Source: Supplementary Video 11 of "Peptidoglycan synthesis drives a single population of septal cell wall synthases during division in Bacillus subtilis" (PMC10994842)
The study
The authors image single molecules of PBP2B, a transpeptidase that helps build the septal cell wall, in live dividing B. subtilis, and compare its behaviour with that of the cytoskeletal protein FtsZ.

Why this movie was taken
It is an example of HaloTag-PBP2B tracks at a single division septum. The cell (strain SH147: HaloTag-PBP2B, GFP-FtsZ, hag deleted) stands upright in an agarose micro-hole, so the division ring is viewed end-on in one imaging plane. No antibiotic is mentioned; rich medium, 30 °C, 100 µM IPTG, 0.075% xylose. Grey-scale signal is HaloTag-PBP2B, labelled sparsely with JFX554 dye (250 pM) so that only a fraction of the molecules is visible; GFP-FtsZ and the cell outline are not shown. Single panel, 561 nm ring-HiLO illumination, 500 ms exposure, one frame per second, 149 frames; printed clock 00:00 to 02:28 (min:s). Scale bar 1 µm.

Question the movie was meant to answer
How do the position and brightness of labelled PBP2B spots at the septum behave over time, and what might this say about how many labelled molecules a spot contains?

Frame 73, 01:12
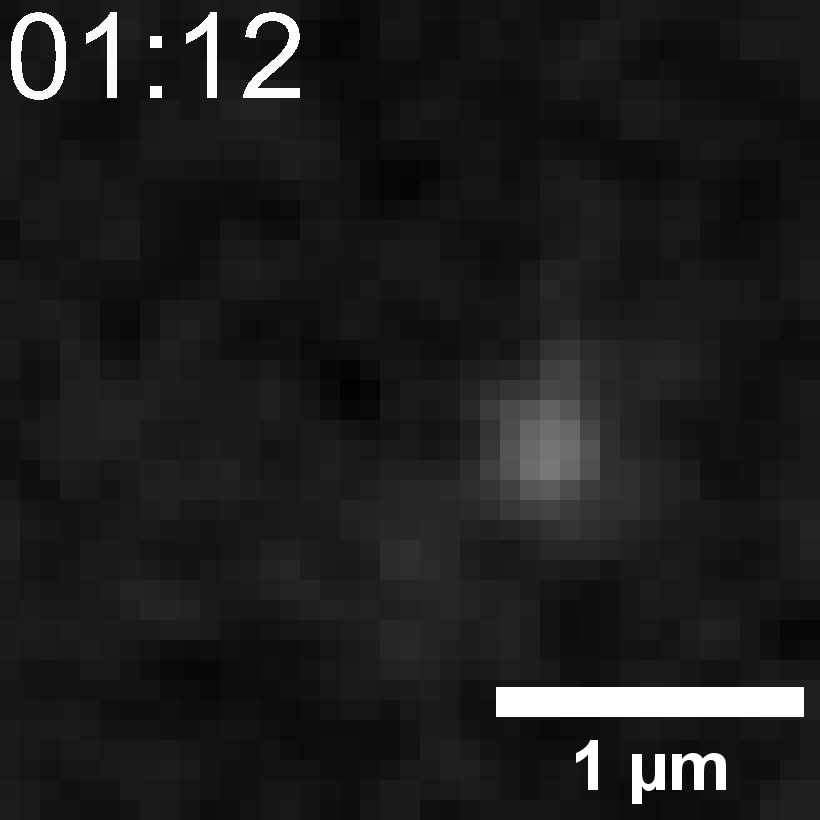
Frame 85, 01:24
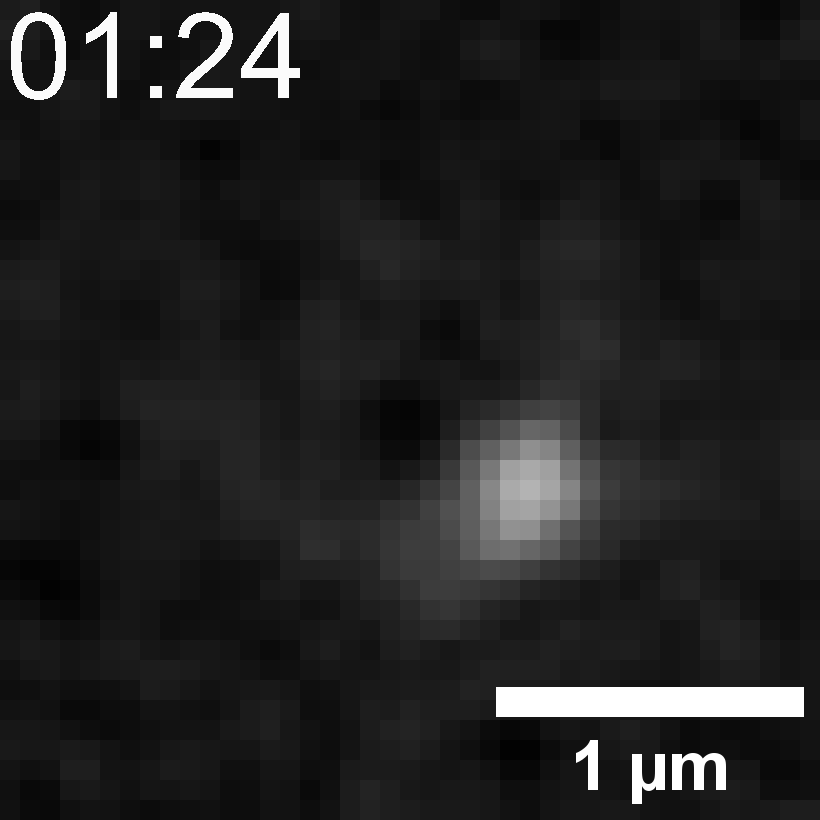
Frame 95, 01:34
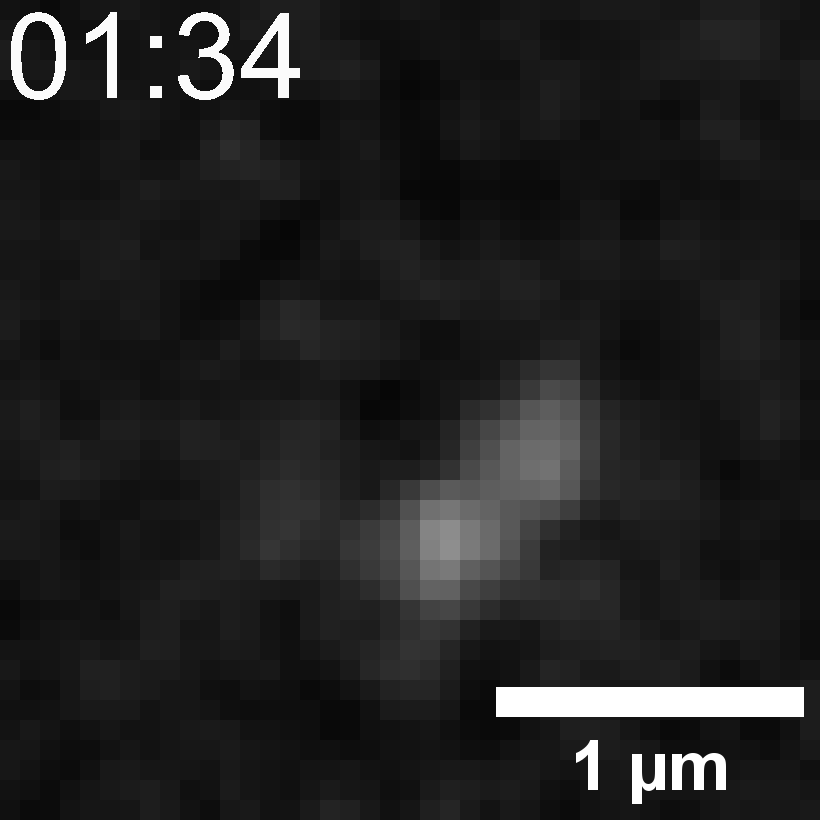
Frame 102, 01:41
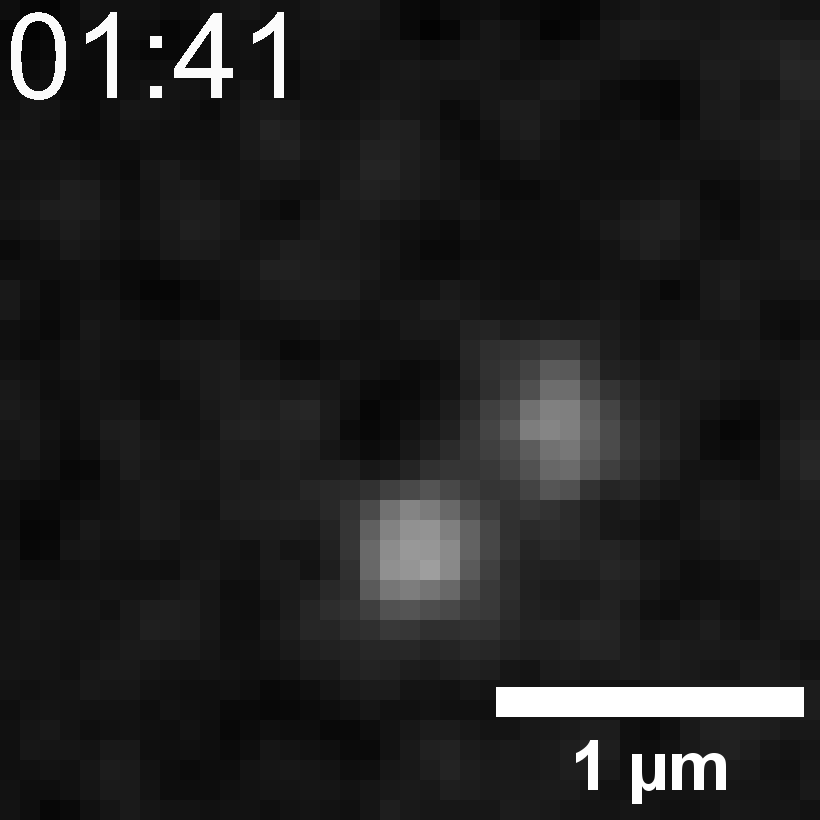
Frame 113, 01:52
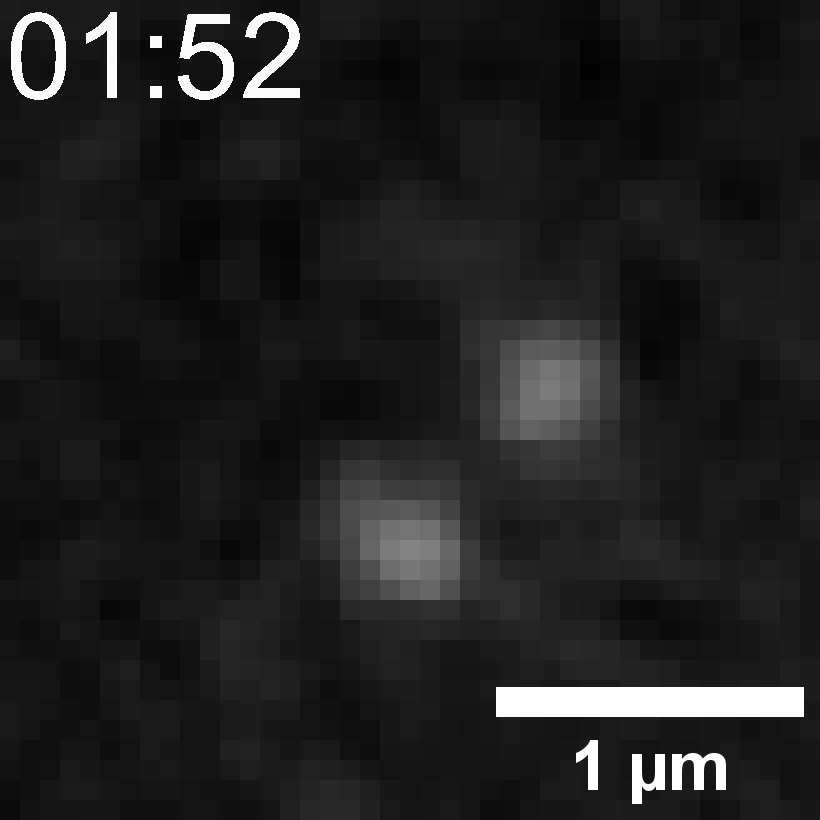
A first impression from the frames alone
A travelling PBP2B probably reverses direction just as a second labelled PBP2B appears beside it. Seen: one spot moves one way round the ring for more than 70 s. Signal then doubles at frames 84-86. By frame 88 there are two spots, one moving back over septum already crossed and one moving on ahead. The spot going back starts where the original was. Inference: the original reversed within a few seconds of the newcomer's arrival. A processive synthase following one glycan strand is not expected to turn round in place, so reversal implies release and re-engagement on another strand, a partner swap, or transfer between complexes. The timing suggests, but cannot show, that the arrival and the reversal are linked. A fast hop by the original to the front position, with the newcomer taking the rear track, fits almost as well.

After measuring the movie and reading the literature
A septal enzyme turns back beside a newcomer
In one dividing Bacillus cell, a labelled wall-building enzyme travelling round the division ring probably turned back within about two seconds of a second labelled enzyme landing beside it, but such turns are common, this timing was seen in 1 of 5 turns examined, and nothing shows that the arrival caused the turn.

PBP2B helps build the wall that divides a Bacillus cell, and labelled molecules circle the septum as they work. Did one travelling PBP2B turn round because another landed beside it? The tests that would settle this, two-colour identity and shuffled arrival times over many septa, cannot be run here, and the repeat test that could be run went against a link: of five turns in three untreated septa, one has a visible arrival.

The event itself is real. A spot with one dye's brightness moved at about 10 nm/s in one direction, changed direction at frame 84.25 (95% range 83.25-85.25), and its returning path has the same speed. Signal rose to twice its value by frame 86, when two single-dye spots lie about 265 nm apart. The leading spot continued in the old direction at the old speed. The spots separate in opposite directions, so drift is excluded.

Who turned is inferred. The returning path joins the approach to within about 20-40 nm, whereas the leading path starts about 215 nm ahead, and the authors draw the same continuous path in Fig. 4b. Two results weaken this. In frame 85 the original site is 4.8 SD brighter than in 55 control frames, so both molecules may have overlapped there. And if the original briefly became diffusive, a 215 nm shift is not rare, 3-13% in 1-2 s. I put reversal of the original at about 70% and a swap at 20-25%; the swap is less likely but not excluded.

Cause is untested. The first reader's premise that reversal is unexpected is weak: 29% of processive runs end in a direction change, and only 3 of 22 brightness jumps coincide with a speed change. One random arrival would fall within 1.5 s of a turn about 4% of the time in these septa, and this event was chosen afterwards. Videos 12 and 13 show brightness jumps without a turn. Sparse labelling leaves unseen arrivals possible at the other four turns.

The source paper plots this kymograph, counts reversals and speed changes at jumps, and proposes opposed synthases within a complex; the elongasome study develops that tug-of-war for the side wall and argues against collisions there. What is left as new is one observation: a resolved newcomer landing close in space and time to a reversal, then running on ahead. It is a clean single example of known behaviour that may suggest a test, and shows no mechanism.

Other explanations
1. Identity swap: the original moves about 215 nm ahead and the newcomer takes the returning track (20-25%). For: leading spot keeps direction and speed (-1.30 vs -1.33 deg/s); overlap at frame 85 makes the identities ambiguous; with a diffusion coefficient of about 0.005 square micrometres per second, read roughly off ED Fig. 4e, a 215 nm shift has a 3% chance in 1 s and 13% in 2 s. Against: the original must switch to diffusion and back within about 2 s while the newcomer takes its place; the largest step in settled tracking is 6.5-6.9 deg against 28 deg. Less likely, not excluded.
2. Arrival causes the reversal, by partner exchange or tug-of-war (about 15%). For: about 1-2 s timing and the frame 85 overlap. Against: 1 of 5 turns; about 265 nm apart by frame 86, so no lasting joint spot.
3. Two dyes in one spot throughout, then splitting (<3%): against, one-dye amplitude in frames 29-83 and a doubling of signal at 85-86.
4. Two lanes crossing (<5%): known in ED Fig. 3, but no second persistent track is seen before frame 85.
5. Drift, focus or display artefact (<2%): opposite motion of the two spots.

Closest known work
Nearest: PMC10994842 (source; passages and figures opened). Same: this event is plotted, reversals are counted, speed change at jumps is counted, opposed synthases are proposed. Left as new: only the remark that in this one event a separately resolved newcomer lands within about 265 nm and 1-2 s of the reversal and runs on ahead.
PMC11208587 (passages opened): B. subtilis side-wall elongasome, frequent reversals explained by tug-of-war between two opposed synthases; collisions considered and judged inconsistent with reversals of isolated filaments. Differs: MreB filaments, not the septum.
PMC10994846 (passages opened): S. aureus septal synthases switch between clockwise and counter-clockwise; no neighbour arrival in the passages read.
PMC6386697 (passages opened): S. pneumoniae PBP2x:FtsW directional movement; no reversal at neighbour arrival in the passages read.

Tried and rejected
Cell drift or rotation: rejected, opposite motion. One blurred spot in frames 86-95: rejected, width grows along one axis and two fixed spots fit far better. Two dyes pre-existing and splitting: rejected by one-dye amplitude. Frame 85 as ordinary brightness noise: unlikely, 0 of 55 control frames reach it; a close pair at -35/-54 deg could mimic it in 8% of simulations. Stall before the turn: frames 68-74 pause (+0.29 deg/s) but motion resumes in frames 75-84. Identity swap by diffusion: calculated and not rejected. Repeat of the coincidence in five movies: looked for, not found. My earlier estimate that the original reversed (85%) was lowered to 70% after the frame 85 control and the diffusion check. Clustering of turns at arrivals: cannot be run on these movies; needs two-colour tracks over many septa and shuffled times.

